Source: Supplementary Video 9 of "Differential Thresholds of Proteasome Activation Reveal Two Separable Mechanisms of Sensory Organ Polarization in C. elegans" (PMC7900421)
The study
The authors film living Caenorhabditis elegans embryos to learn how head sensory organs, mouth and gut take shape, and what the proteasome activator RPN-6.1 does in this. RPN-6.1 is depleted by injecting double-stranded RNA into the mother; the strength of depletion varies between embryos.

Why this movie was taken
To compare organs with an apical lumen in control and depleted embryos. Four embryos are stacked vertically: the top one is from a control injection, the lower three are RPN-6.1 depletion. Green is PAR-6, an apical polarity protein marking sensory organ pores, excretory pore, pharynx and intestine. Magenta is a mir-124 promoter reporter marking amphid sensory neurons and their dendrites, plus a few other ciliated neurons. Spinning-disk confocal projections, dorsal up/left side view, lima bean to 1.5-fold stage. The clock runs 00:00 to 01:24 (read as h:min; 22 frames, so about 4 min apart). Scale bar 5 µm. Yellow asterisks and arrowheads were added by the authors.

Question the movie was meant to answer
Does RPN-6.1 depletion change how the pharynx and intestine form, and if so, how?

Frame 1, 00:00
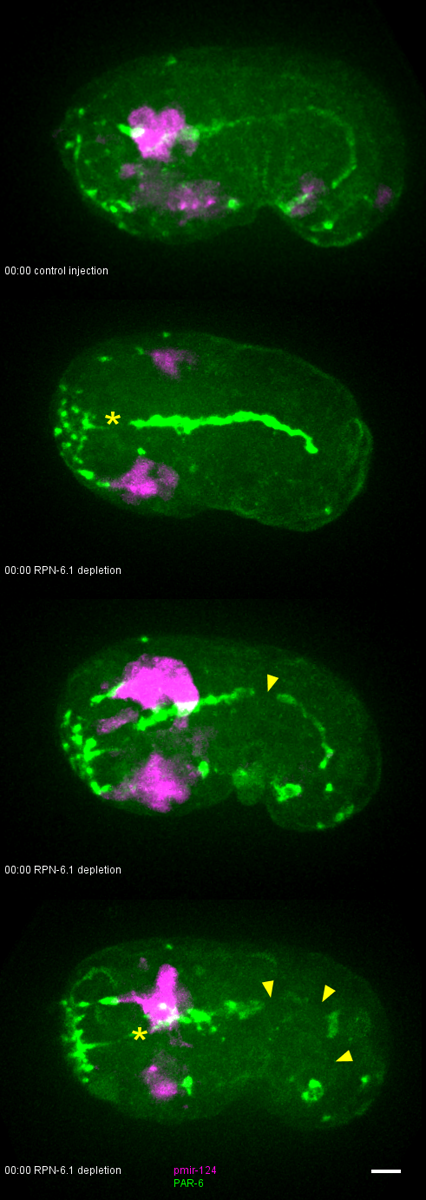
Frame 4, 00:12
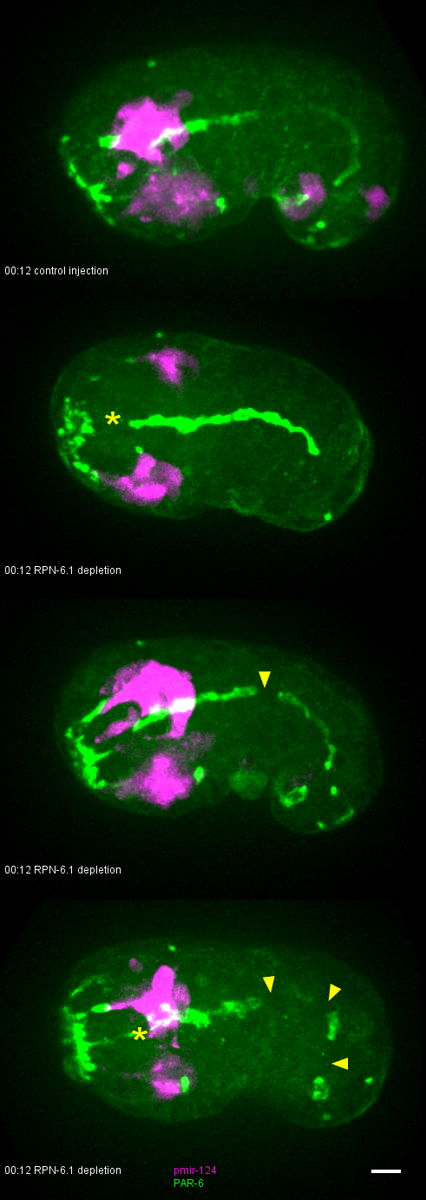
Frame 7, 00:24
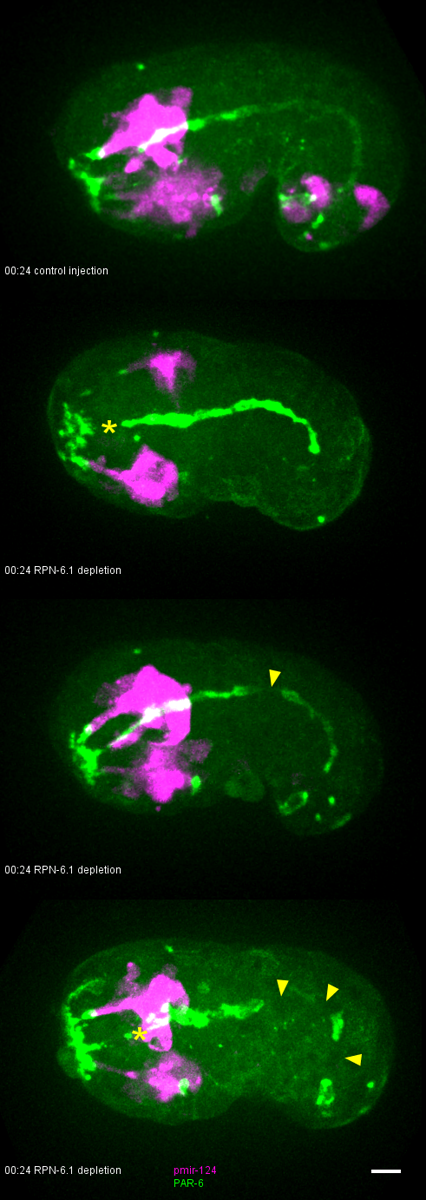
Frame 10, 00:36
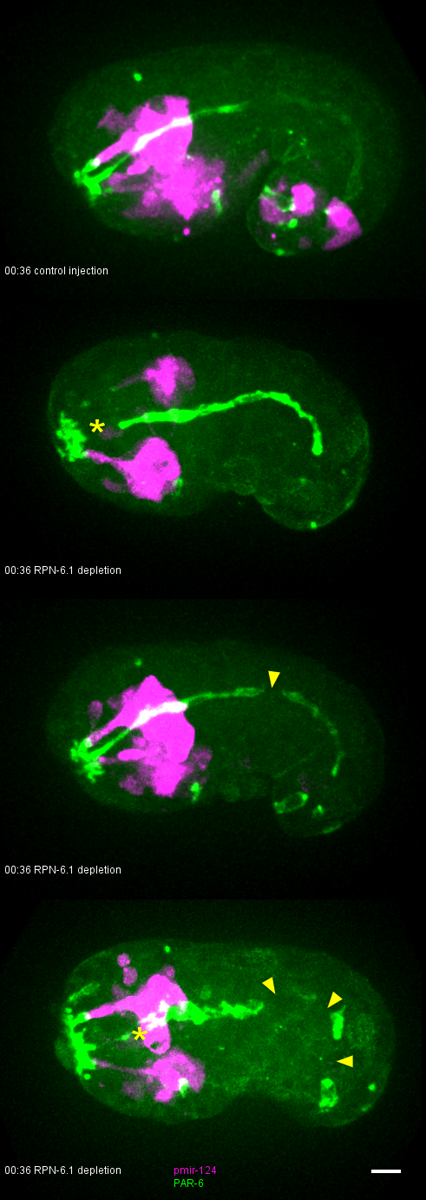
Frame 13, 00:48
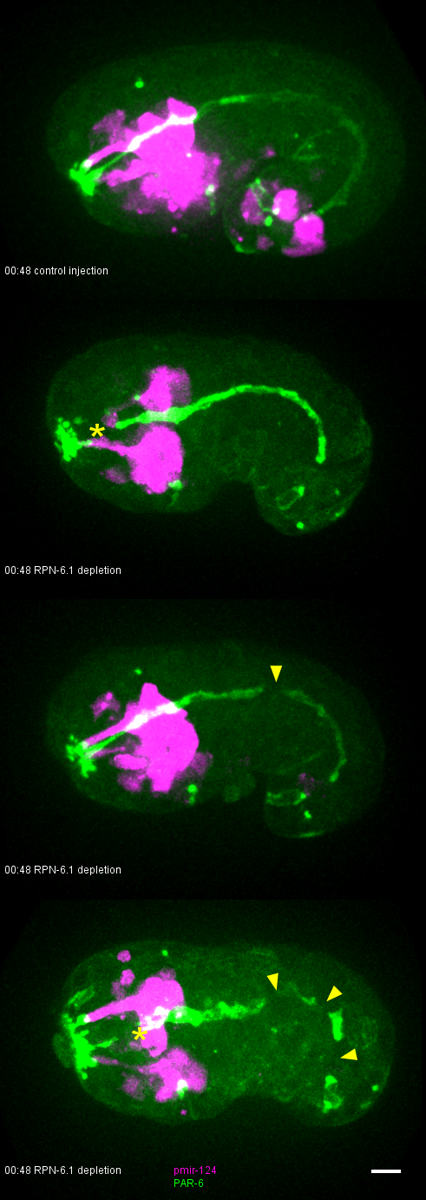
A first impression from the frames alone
Tail mir-124 reporter signal is strong in the control but late and faint, or undetected, in depleted embryos. Seen: control tail cells show reporter from the start and brighten to saturation by about 00:28-00:36. The second depleted embryo shows only a faint tail patch from about 00:48, although its elongation nearly matches the control. The first and third show no clear tail signal to the end, while their head amphid groups are bright. The notes follow tract gaps only. Established: ciliated phasmid neurons lie in the tail. Inference: depletion may delay or prevent tail neuron differentiation or reporter expression more than in the head, so body stage alone may not explain it. Depth, roll or contrast scaling are serious alternatives.

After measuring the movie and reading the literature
Dim tail marker: probably reporter variation, not depletion
The one control worm embryo has a far brighter tail marker than all six treated embryos, but untreated embryos range from bright to very faint and the marker sits on an unstable piece of DNA, so these films cannot show that the treatment affects tail neurons.

What could not be tested comes first: there are no raw stacks, no marker for loss of the reporter array, no cell identities, and only one injected control. The cause of the tail difference is therefore an inference.

What is seen is clear. The control's tail reporter reads 104 display units at 0 min and saturates by 24 min. Depleted 1 stays at zero until a trace at 84 min. Depleted 2 is present but faint from the first frame (25), not only from 48 min, and ends at 111. Depleted 3 shows specks of 7-16. Overall brightness is not the reason: depleted 2 starts with a brighter head than the control. Video 8 adds three more depleted embryos, so six of six lie below the control. Both movies use the same control embryo.

The proposed meaning, delayed or blocked tail neuron differentiation, is not supported. The authors describe phasmid expression in wild type as 'much weaker' than in amphids, so a saturated tail is the unusual case. Of four untreated embryos I could score, two have a clear tail (Video 5, Video 7 ablated), one shows only granules and haze (Video 7 unablated), and one with an integrated version of the reporter has a very faint patch, 20-26 units under a saturated head (Video 6). That is about what depleted 2 shows for its first 36 minutes, although reporter and exposure differ.

The reporter here, mjEx142, is an extrachromosomal array. Such arrays are lost at some divisions and give patchy expression (PMC1539001). Compact PAR-6 spots and a hindgut lumen do form in the tail of depleted 1, which suggests tail organs are polarising; I did not identify the cells.

Several measurements go against me. The two clear untreated tails exceed four of the six depleted ones. Darkening the black level of those movies did not remove their late tails, so clipping explains only the loss of already weak signal. In Video 5 the tail is visible before the head saturates, the reverse of the depleted embryos. A dark tail with both amphid groups bright needs array loss in more than one lineage, or weak expression as well.

The paper prints the contrast in Figure 6 without comment, crops most of the tail in Figure 5, and does not score it. I put 65% on variable weak expression plus scaling, 20% on depth, roll, stage and clipping, 12% on a real depletion effect and 3% on labelling. The practical message is a caution: this movie's tail should not be used to judge neuronal fate.

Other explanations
(a) Depth, roll, stage and clipping as the main cause, about 20%: for, differing rolls, some less elongated embryos, black clipping, and a simulated floor of 15-30 units removes most or all of a weak tail such as Video 6 (26 to 12 to 0) and depleted 2 early (25 to 11 to 3). Against, the same floor leaves bright tails intact, and depleted 2 is similarly oriented and elongated to the control with a fourfold dimmer tail at 0 min. (b) Real RPN-6.1 effect on tail reporter onset, about 12%: for, 6 of 6 depleted dim or late, with late rises in depleted 2 (28 to 111) and in Video 8's last embryo (3 to 100); against, 2 of 4 untreated embryos also without a bright tail, N=1 injected control. (c) Splice or labelling error, about 3%: Figs 5 and 6 agree with the movies. Compatible with any: part of the control's signal is not phasmid neuron (a posterior crescent appears in wild-type Videos 5 and 7); identity untested.

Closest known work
Nearest opened: PMC7900421, the source. Same embryos; it already reports weak phasmid expression in wild type and says the reporter is unchanged by depletion. Left over: the uncommented tail difference between one control and six depleted embryos. PMC1539001 (opened): extrachromosomal arrays are mitotically unstable and give mosaics; same kind of explanation, different transgene and tissue. PMC7538159 (search hit, not opened): ubiquitin-dependent regulation of DMD-4 in phasmid neurons, about sex differences. Clark et al. 2010, source of the reporters, was not found in the searches.

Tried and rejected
Global brightness as cause: rejected. Clipping as sole cause: tested by raising the floor; it came out against for bright tails and for only where tails are already weak. Head/tail ratio at matched head level: unusable, heads saturate. Video 7 unablated reading of 91-92 at 38 and 36 min: it goes against calling this tail empty, but the view shows gut granules and no discrete cell, so I do not count it as tail neuron signal. Video 8 as independent control: rejected, same embryos. Video 6 ventral panel: too early and too little tail to score. No significance test: one injected control, unequal scaling.

